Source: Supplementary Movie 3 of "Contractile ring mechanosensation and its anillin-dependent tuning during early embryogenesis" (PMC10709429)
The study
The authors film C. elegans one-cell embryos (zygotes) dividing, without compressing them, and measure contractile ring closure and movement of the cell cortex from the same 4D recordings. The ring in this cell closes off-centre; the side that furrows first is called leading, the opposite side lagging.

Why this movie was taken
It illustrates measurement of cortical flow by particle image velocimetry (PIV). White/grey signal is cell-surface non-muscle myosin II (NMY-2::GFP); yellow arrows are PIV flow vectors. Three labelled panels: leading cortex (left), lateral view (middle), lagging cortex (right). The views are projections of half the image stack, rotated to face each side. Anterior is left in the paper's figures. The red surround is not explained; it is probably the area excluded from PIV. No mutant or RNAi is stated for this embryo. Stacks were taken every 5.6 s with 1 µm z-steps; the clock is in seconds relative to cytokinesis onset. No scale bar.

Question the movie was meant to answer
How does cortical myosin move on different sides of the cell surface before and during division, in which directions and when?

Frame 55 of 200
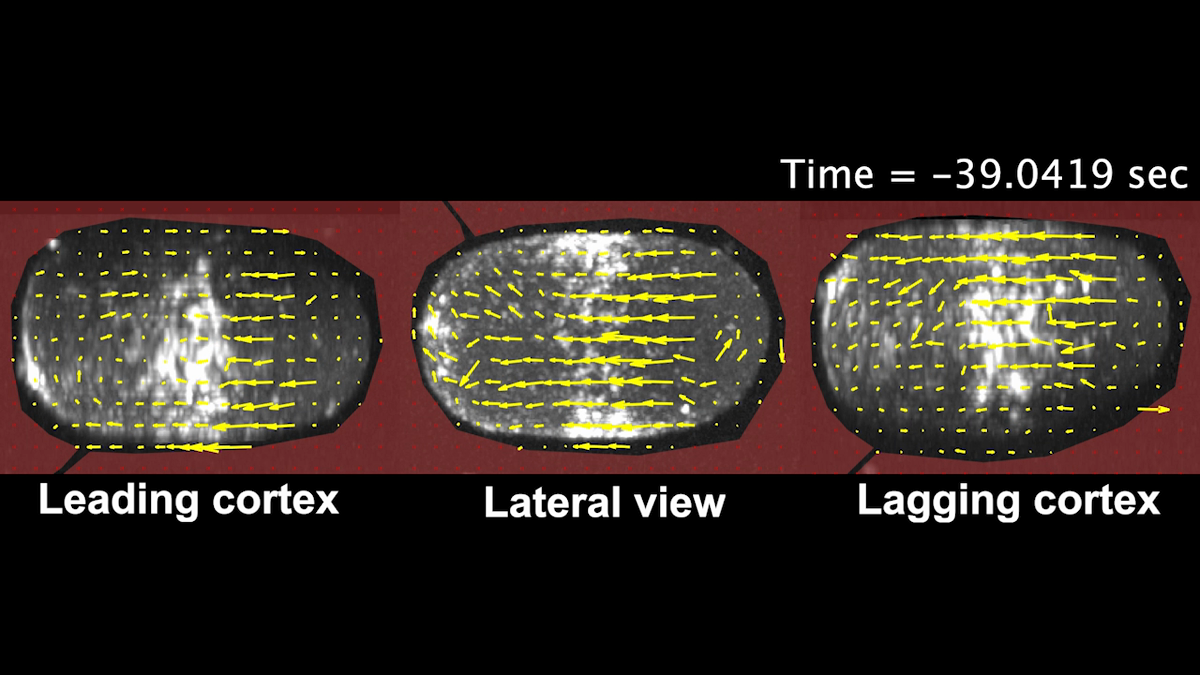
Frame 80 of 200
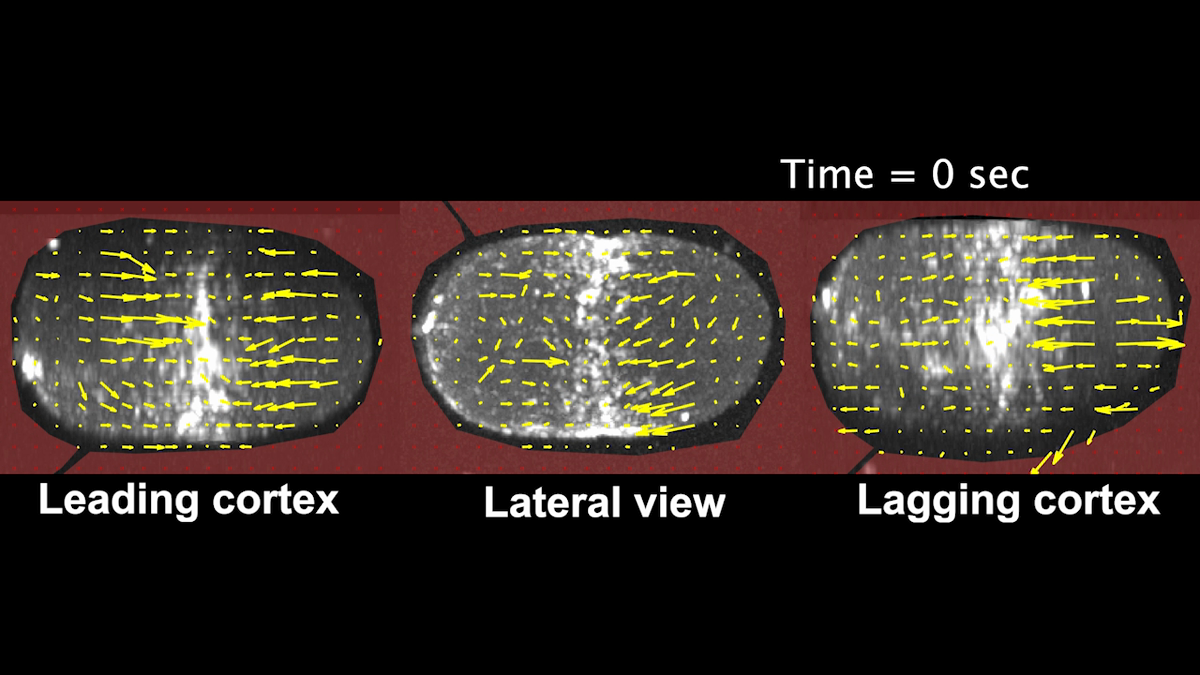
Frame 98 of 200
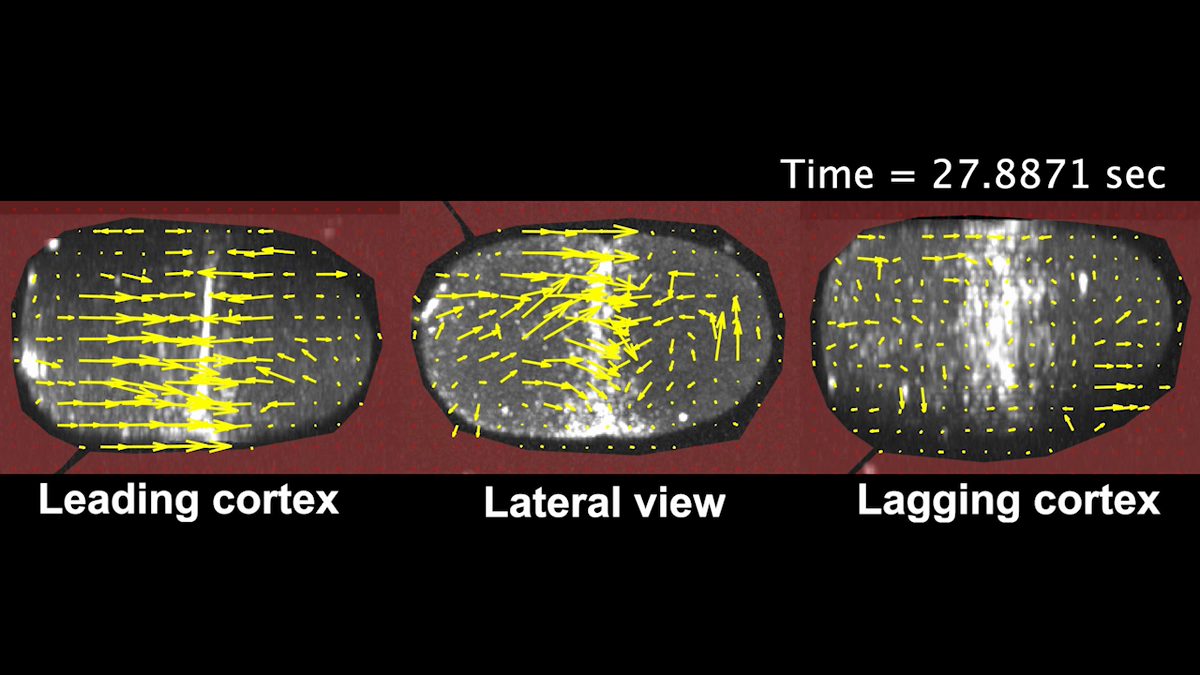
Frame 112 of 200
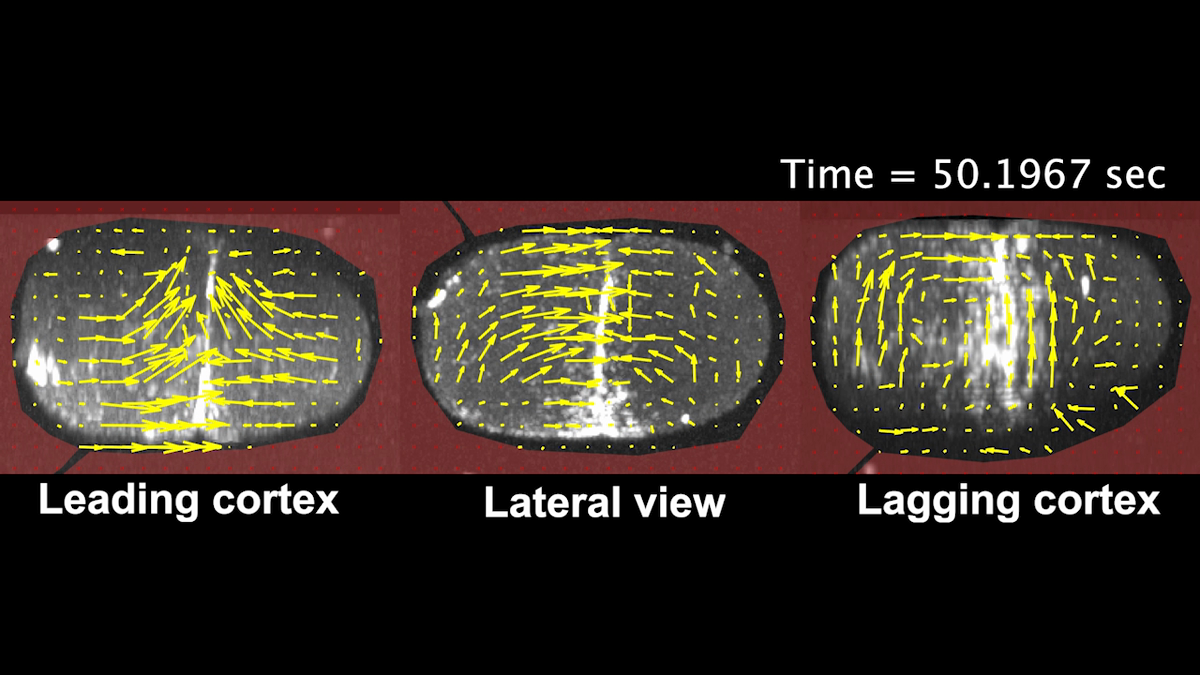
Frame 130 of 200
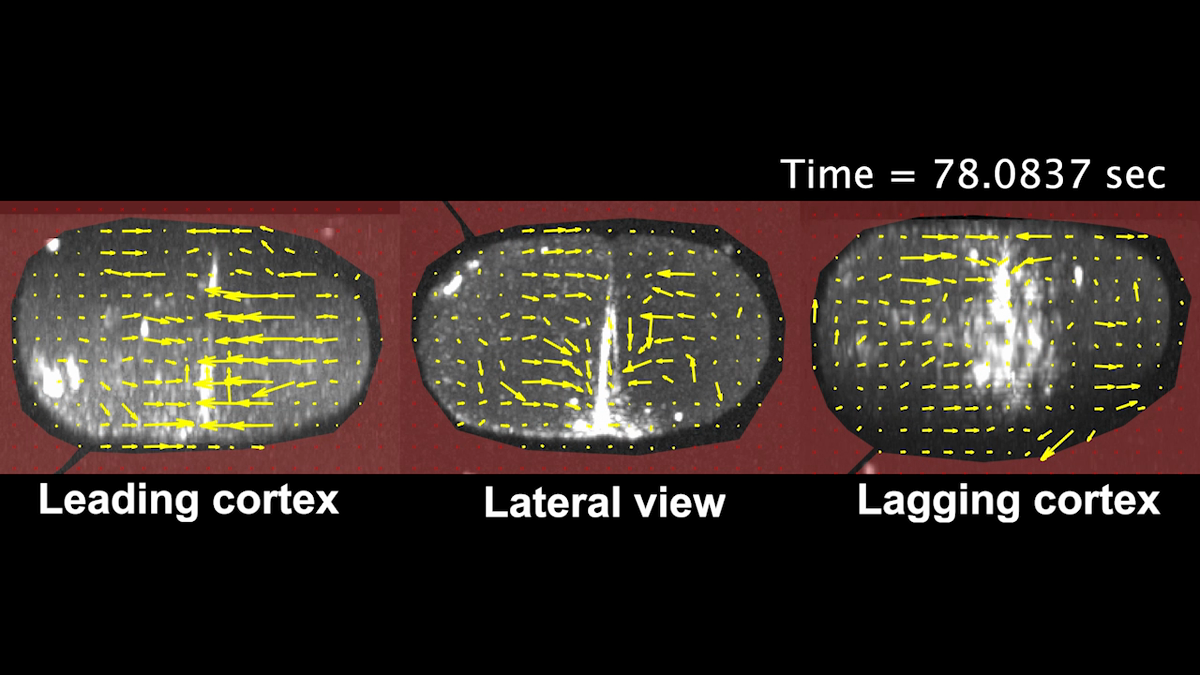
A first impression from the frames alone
Circumferential motion reverses near cytokinesis onset, and the supposedly fixed posterior spot follows the reversal. Seen: at about -56 s and again from -6 to 6 s, lateral vectors tilt toward the lagging side, with matching tilts on the lagging face. From 17 s the tilt flips toward the leading side (17, 50, 61 and 95 s). The posterior lagging spot shows the same reversal. By eye in the close-ups, it moves away from the imaged lateral face between about -56 and 0 s. It then turns near 5 s and drifts back toward that face until the end, by roughly 15% of embryo width. My notes called this spot still. Over the whole movie it is not, and it moves in the same sense as the anterior polar bodies. Inference: a whole-cell or whole-cortex rotation that changes handedness at onset may add to the pull from the leading furrow. Short-window comparisons underestimated it. Chiral cortical torque or rocking inside the eggshell are alternatives.

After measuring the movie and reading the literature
Uncompressed worm zygote surface drifts around, spot returns
In one dividing worm egg filmed without squeezing, a surface spot turned about 20 degrees around the long axis before furrowing while the rest of the visible surface drifted less in the same direction, and the spot later turned back.

The first reader thought that the surface of this zygote turns one way around its long axis before cytokinesis and the other way afterward. Tests that would prove this, a 3D angle trace against a labelled shell in many embryos, could not be run. What can be tested supports the first half better than the second.

Supplementary Movie 1 appears to show the same embryo without arrows. One posterior spot, in this one embryo, moved about 25 px toward the lagging side before onset, stayed for about a minute, and came back 14 to 19 px. Outside beads stayed still in both relevant directions. Matched to the lagging view of Movie 3, the spot goes from about 40 degrees about the long axis to 60, then to about 40, at a near-surface radius.

Is it the whole surface? Before onset, 7 of 7 regions on three faces moved in the sense of one rotation, 5 of 7 clearly. Anterior and posterior steps correlated, unlike counter-rotating chiral flow. But the amounts differ: 17 px in the posterior and 7 px in the anterior, roughly 10 and 4 degrees against 20 for the spot (conversion inferred). A rigid turn is therefore not shown.

After 70 s, 4 of 7 regions moved the opposite way, but the lateral face did not differ from zero, and from 156 to 185 s its posterior part moved toward the lagging side again. The spot also moved toward the furrow, so drag may explain much of its return. The polar bodies leave the anterior pole and are poor evidence for rotation.

In the only independent embryo tested, Movie 2, the polar body turns at about 84 s, but just 1 of 4 regions reverses clearly, and the posterior lagging region does not. The sense looks opposite and the turn later, although a mirrored display cannot be excluded. Fixed handedness and a reversal locked to onset are not supported; rocking in the shell fits at least as well.

The source paper says that its uncompressed embryos do not rotate. Its colour-coded example contains the spot's small spread, and its convergence plots would cancel uniform rotation. Rotation before zygote cytokinesis is already published. Only the return was not found, in a limited search that did not open the two most relevant older papers.

Commitment: same-direction drift before onset, 80%; near-rigid turn, 50%; genuine counter-rotation after onset, 40%; chiral switch, 10%. Cause is untested. In this embryo, "without cell rotation" needs a small qualification.

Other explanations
1. Furrow- or leading-directed drag alone. For: the spot moves toward the furrow after 100 s; the paper shows strong ring-directed flow. Against: it does not explain same-sign motion before the furrow; late leadA and lagging regions share one sign. About 45% for the return, under 10% for the first phase.

2. Handed cortical torque that changes handedness at onset (first reader's idea). For: published net-rotating P0 flow. Against: Movie 2 looks opposite in sense (lagA -1.67 [-2.33,-0.83] at 0-35 s, then 2.53 [1.27,3.73] at 84-170 s; polar body turns at about 84 s, bead fixed), if neither display is mirrored. About 10%.

3. Passive rocking or elastic return in the shell. For: return, apparently opposite sense in two embryos, common bursts at 20-25 s, renewed lagging-ward motion at 156-185 s. Against: shell not labelled, n = 2. About 35%.

4. The spot is a granule that moves partly on its own. For: it moves more than the surface PIV around it. Against: steps correlate with posterior PIV (r 0.53). About 20%.

5. Stage or focus drift. Against: fixed beads. Under 5%.

6. Spot is several objects. Against: continuous in Movie 1. Under 5%.

7. Polar bodies follow anterior-directed then ring-directed surface flow. For: they leave the pole after onset in both embryos. About 60%, so they are weak evidence for rotation.

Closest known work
Nearest opened: PMC7394549 (by keyword) reports a whole-cell rotation before P0 cytokinesis and net-rotating P0 flow in which both halves move the same way. Same: timing, coherent halves. Differs: standard agarose mounting; no reversal in the passages read. What is left as possibly new is only the return after onset in an embryo filmed without compression, and that is the weaker half.

PMC6803361 (opened): rotational flow just before ring formation, 0.8 µm/min uncompressed and up to 23 µm/min at 40% compression. The spot here, assuming a 15 µm radius, moves about 4-5 µm/min and the surface PIV about 1-2.5 (inference). No return described in the passages read.

PMC11194556 (by keyword): ring-driven whole-cell rotation of AB; embryo essentially free to rotate in the shell. It lists Schonegg 2014 and Zaatri 2021 (anaphase chiral cortical rotation in the zygote); I opened neither, and either could contain the return.

PMC4269833 (abstract only): counter-rotating chiral flow; here the halves agree.

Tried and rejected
Frame-by-frame arrow tilts: rejected, z-steps coarse. Free Movie 3 spot track before -56 s: another object, replaced by x-matched tracking. Equatorial lateral PIV after onset: rejected, it follows the ring moving inward. Lower cell edge in a check was wrong (caught a panel line), so its angles are not used. Movie 2 time labels in the a check bead and polar-body table are wrong; 5.61 s per frame is used. PIV control: an imposed 3 px shift was recovered at 5 of 5 positions in Movie 2; none was run on Movie 1 or the masked Movie 3.

Movie 2 in full: leadA -0.83 [-2.67,0.58], -0.89 [-1.67,0.00], 0.47 [-0.47,1.40], 1.16 [0.52,1.79] for 0-35, 35-84, 84-170, 170-330 s; leadP includes zero in all four windows; lagA -1.67, 0.00, 2.53, 1.09; lagP 1.00 [0.00,2.00], then -0.06, 3.00, 1.97, so lagP has no early motion in the opposite sense. Before -66 s in Movie 3, leadA is -0.31 [-0.52,-0.10]. Aligning the movies by sharpness of the leading line suggests +45 s, putting the Movie 2 reversal near 40 s, too rough to call locked.

